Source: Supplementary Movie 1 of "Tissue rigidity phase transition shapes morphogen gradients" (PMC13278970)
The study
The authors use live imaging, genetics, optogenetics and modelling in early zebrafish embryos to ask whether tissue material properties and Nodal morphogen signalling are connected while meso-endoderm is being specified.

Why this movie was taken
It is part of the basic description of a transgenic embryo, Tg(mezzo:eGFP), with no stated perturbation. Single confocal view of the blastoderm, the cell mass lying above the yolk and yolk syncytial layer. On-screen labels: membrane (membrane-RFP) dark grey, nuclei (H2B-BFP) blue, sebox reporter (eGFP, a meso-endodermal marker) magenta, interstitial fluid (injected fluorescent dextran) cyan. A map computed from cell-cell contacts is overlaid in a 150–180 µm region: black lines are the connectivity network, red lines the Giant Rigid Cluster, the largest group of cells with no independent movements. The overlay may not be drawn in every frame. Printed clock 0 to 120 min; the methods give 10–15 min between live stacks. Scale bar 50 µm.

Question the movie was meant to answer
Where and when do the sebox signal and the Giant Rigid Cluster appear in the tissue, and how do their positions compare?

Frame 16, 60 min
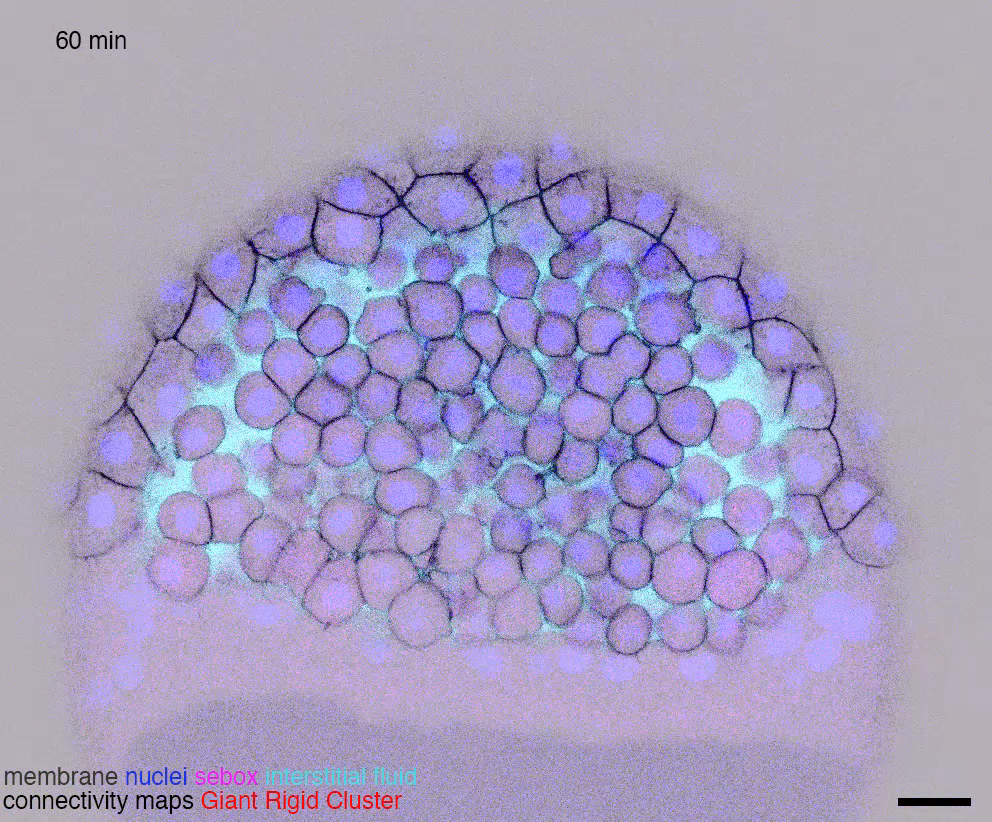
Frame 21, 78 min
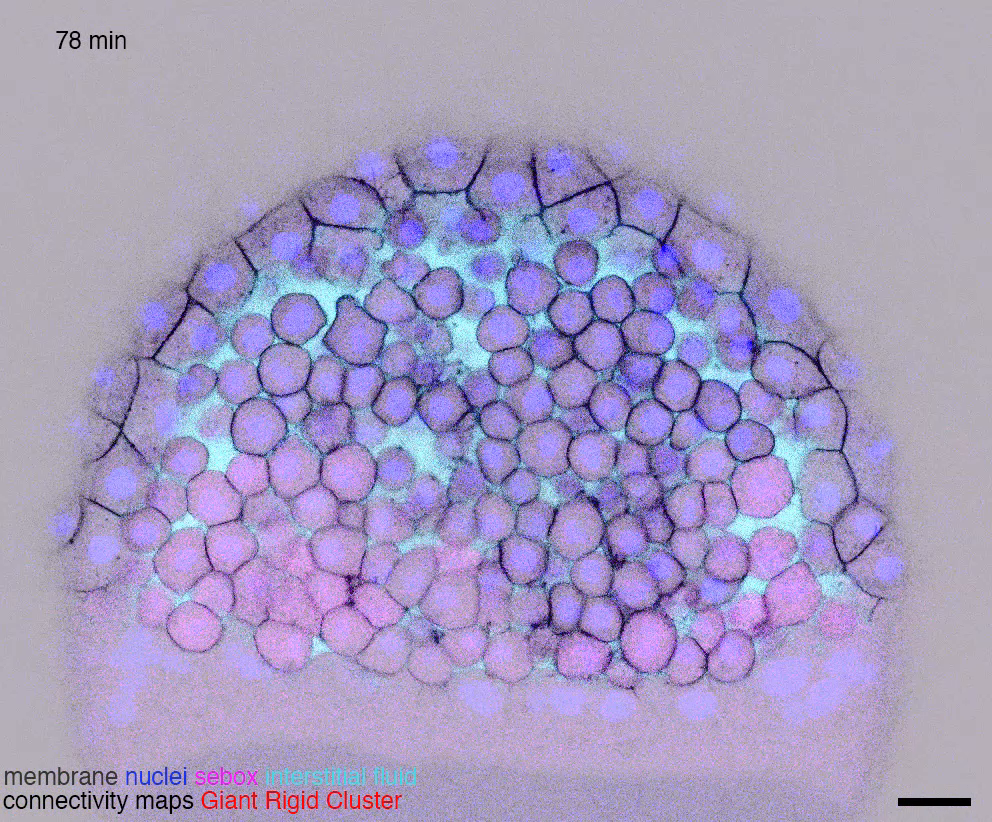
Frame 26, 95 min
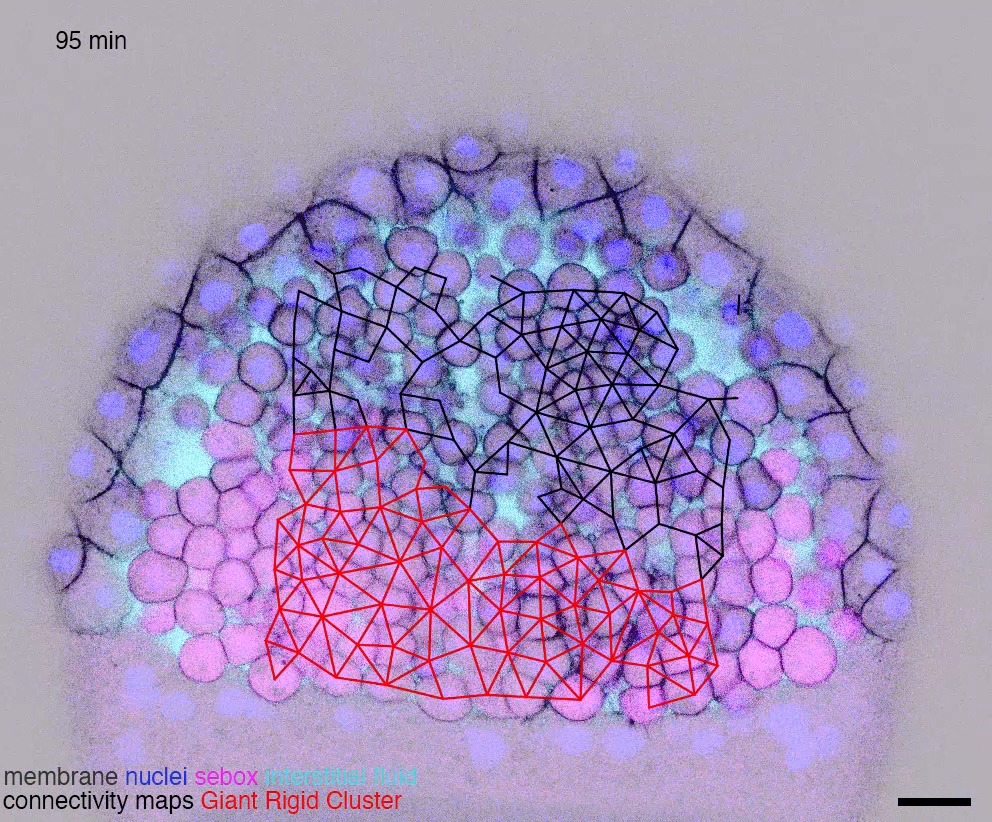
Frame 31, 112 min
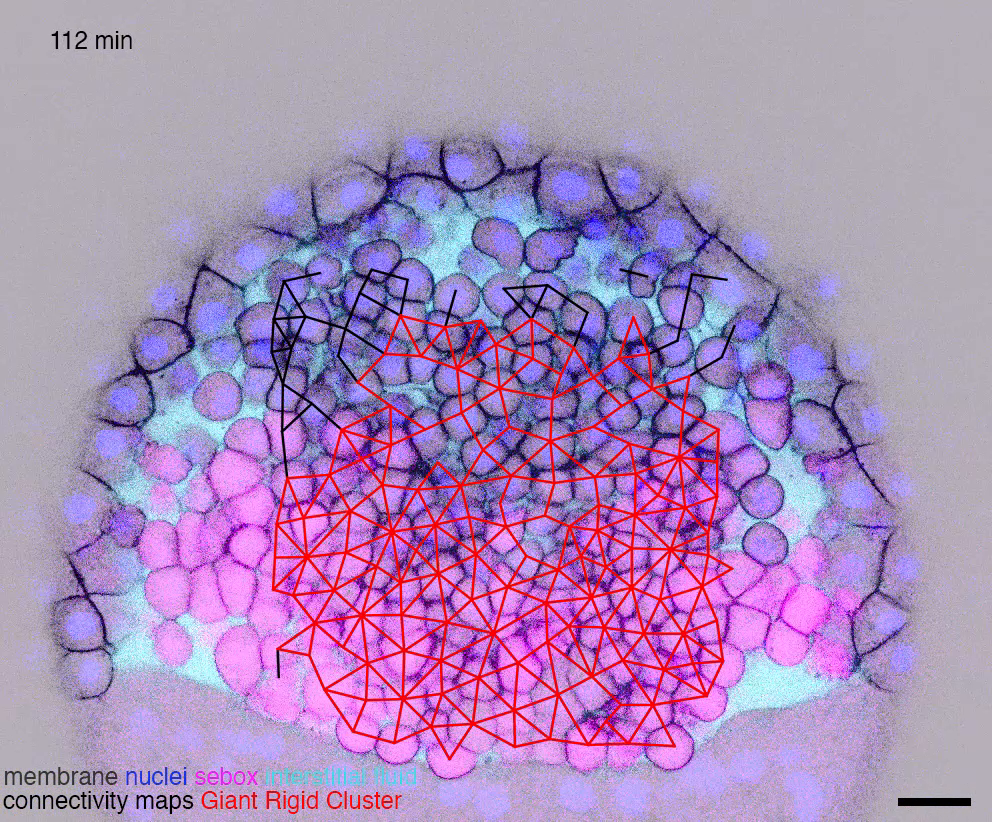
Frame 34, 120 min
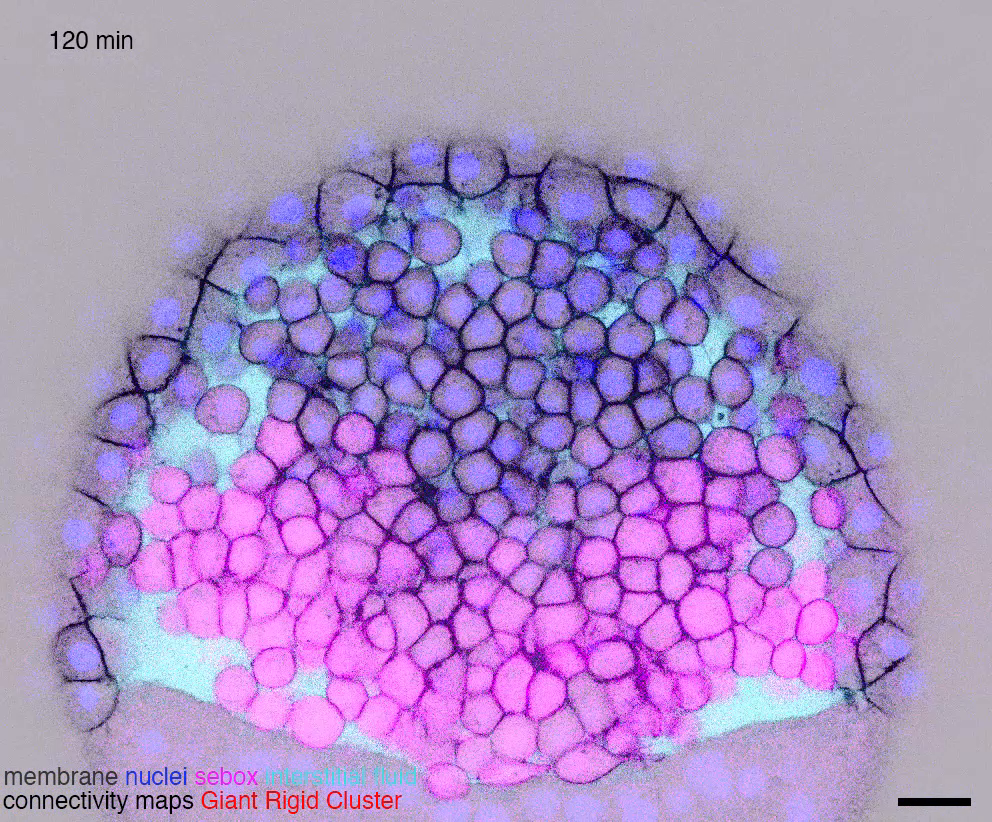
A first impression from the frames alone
A second, reporter-poor compact domain forms at a distance and is absorbed into the Giant Rigid Cluster. Seen: at 95 min an animal-side patch is densely triangulated, contains little sebox reporter and lies outside the cluster; the links between the two are sparse and fluid separates them. At 112 min the cluster includes most of this area and the gaps are mostly closed. Inference: rigidity may start at two sites and join abruptly when a few bridging contacts form, as in rigidity percolation, instead of spreading outward from the Nodal territory. The display marks only the largest cluster, so a second rigid body would be drawn as non-rigid. That could make the rigidity-reporter match at 95 min look better than it is.

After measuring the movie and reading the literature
A hidden second rigid patch, barely separate
In one embryo, at one of six mapped times (95 minutes), the drawn contact map contains a second stiff block of 30 mostly reporter-poor cells that is left uncoloured; the two blocks are a single cell contact from counting as one, and count as one if cells just outside the analysed window are included.

Two tests that the idea of two separate origins needs cannot be run here: no map exists between 95 and 112 min, and contacts in depth are not shown. A third, widening the crop, came out against it.

Zebrafish blastoderm cells either touch enough neighbours to lock together or float loosely in fluid. The movie colours red only the largest locked group, which at 95 min lies in mostly reporter-positive tissue near the yolk. The first reader suspected a second locked group among the black lines.

For the drawn network that is correct. I traced the 95 min map and computed rigidity independently. The calculation recovered the red cluster link for link (69 of 134 cells) and a second rigid body of 30 cells; the next had four. Its reporter level is near that of the unspecified cells (median 17 against 15) and below the red cluster (48), although some of its cells reach 37-45 and some red-cluster cells are low. It survives deletion of 14 random links. At the other five mapped times the second cluster has 5, 8, 12, 5 and 6 cells, but relative to the largest cluster 52 min is similar. None of 360 random networks of the same density gave a second cluster of 30; spatially correlated contact loss was not simulated.

The separation is fragile. Twenty-two of 82 plausible single contacts fuse the bodies into 109 cells, and three missed plus three false contacts do so in about half of trials. The window stops where tissue continues: adding six cells just beyond its right edge, with contacts I judged clear, gave one cluster of 111. That is one unblinded reading, but the Methods warn that crop edges underestimate connectivity. The fluid gap is wider at 95 min than at 86 or 103, so a section difference is possible.

My reading is a network close to its rigidity threshold, perhaps already joined outside the crop. What is seen is a second rigid block in one map of one embryo in one plane; its cause, its history and its mechanical effect are untested. If it holds, rigidity at 95 min reaches further beyond the reporter zone than the red lines suggest.

The source paper prints what looks like this network (Fig. 2a') but plots only the largest cluster; Extended Data Fig. 1e shows another without an obvious second patch. The 2021 Cell study already coloured and measured second clusters and showed the one-link jump. What is new is this marginal, reporter-poor example.

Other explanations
(1) Genuine two-site start joined later by a few contacts (about 15%). For: rigid, mostly reporter-poor 30-cell patch, one link from joining; a 12-cell animal-side second cluster at 52 min. Against: second cluster only 5 cells at 70 min; 86 and 103 min have no map; separation is lost with the flank cells. Needs cell tracking and dense maps, neither possible here. (2) Section or depth difference, or segmentation error, at the 95 min stack (about 20%). For: gap fluid 0.079, 0.189, 0.057 at 86, 95, 103 min; three wrong links each way merge the blocks in 55% of trials. Not testable in one plane. (3) Patch dense but not rigid: rejected for the drawn 2D network; 3D and real mechanics untested. (4) Smooth advance of the cluster edge: cannot be excluded, no map between 95 and 112 min; it is compatible with the best explanation. At 112 min only 11 of 308 single deletions cost the main cluster 20 or more cells, so by then the join does not hang on one contact in most places, though a chain of single links remains.

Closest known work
PMC8055543 (Petridou et al., Cell 2021; opened) is nearest: same tissue type and method. It colours a second giant cluster, states that a single added link can sharply enlarge the giant cluster (Fig. 1G legend), reports power-law sizes of other clusters near criticality, and plots second-cluster size in wild-type and Chk1-overexpressing central blastoderm, larger where contact loss is spatially correlated. Left as new: one example at the margin during specification, in which the second cluster is mostly poor in a meso-endodermal reporter. PMC13271890 (passages opened): GRC size jumps at critical connectivity in the same embryo; the passages read treat only the GRC. PMC13278970 (source; opened).

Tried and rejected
Rebuilding the 103 min network by hand: not attempted, since three wrong links each way already flip the answer in about half of trials. The first two null runs crashed on networks with a single cluster; corrected in a check. First tracing missed red links at 52, 70 and 112 min; added back. At 112 min two spurious links through one node were removed. A contact between the two flank nodes 115 and 117 alone does not merge the blocks. Supplementary Movie 2 shows Smad2 and fluid without a network. Not run: correlated-loss null, cell tracking between stacks, 3D contacts, extension of the crop on the left.

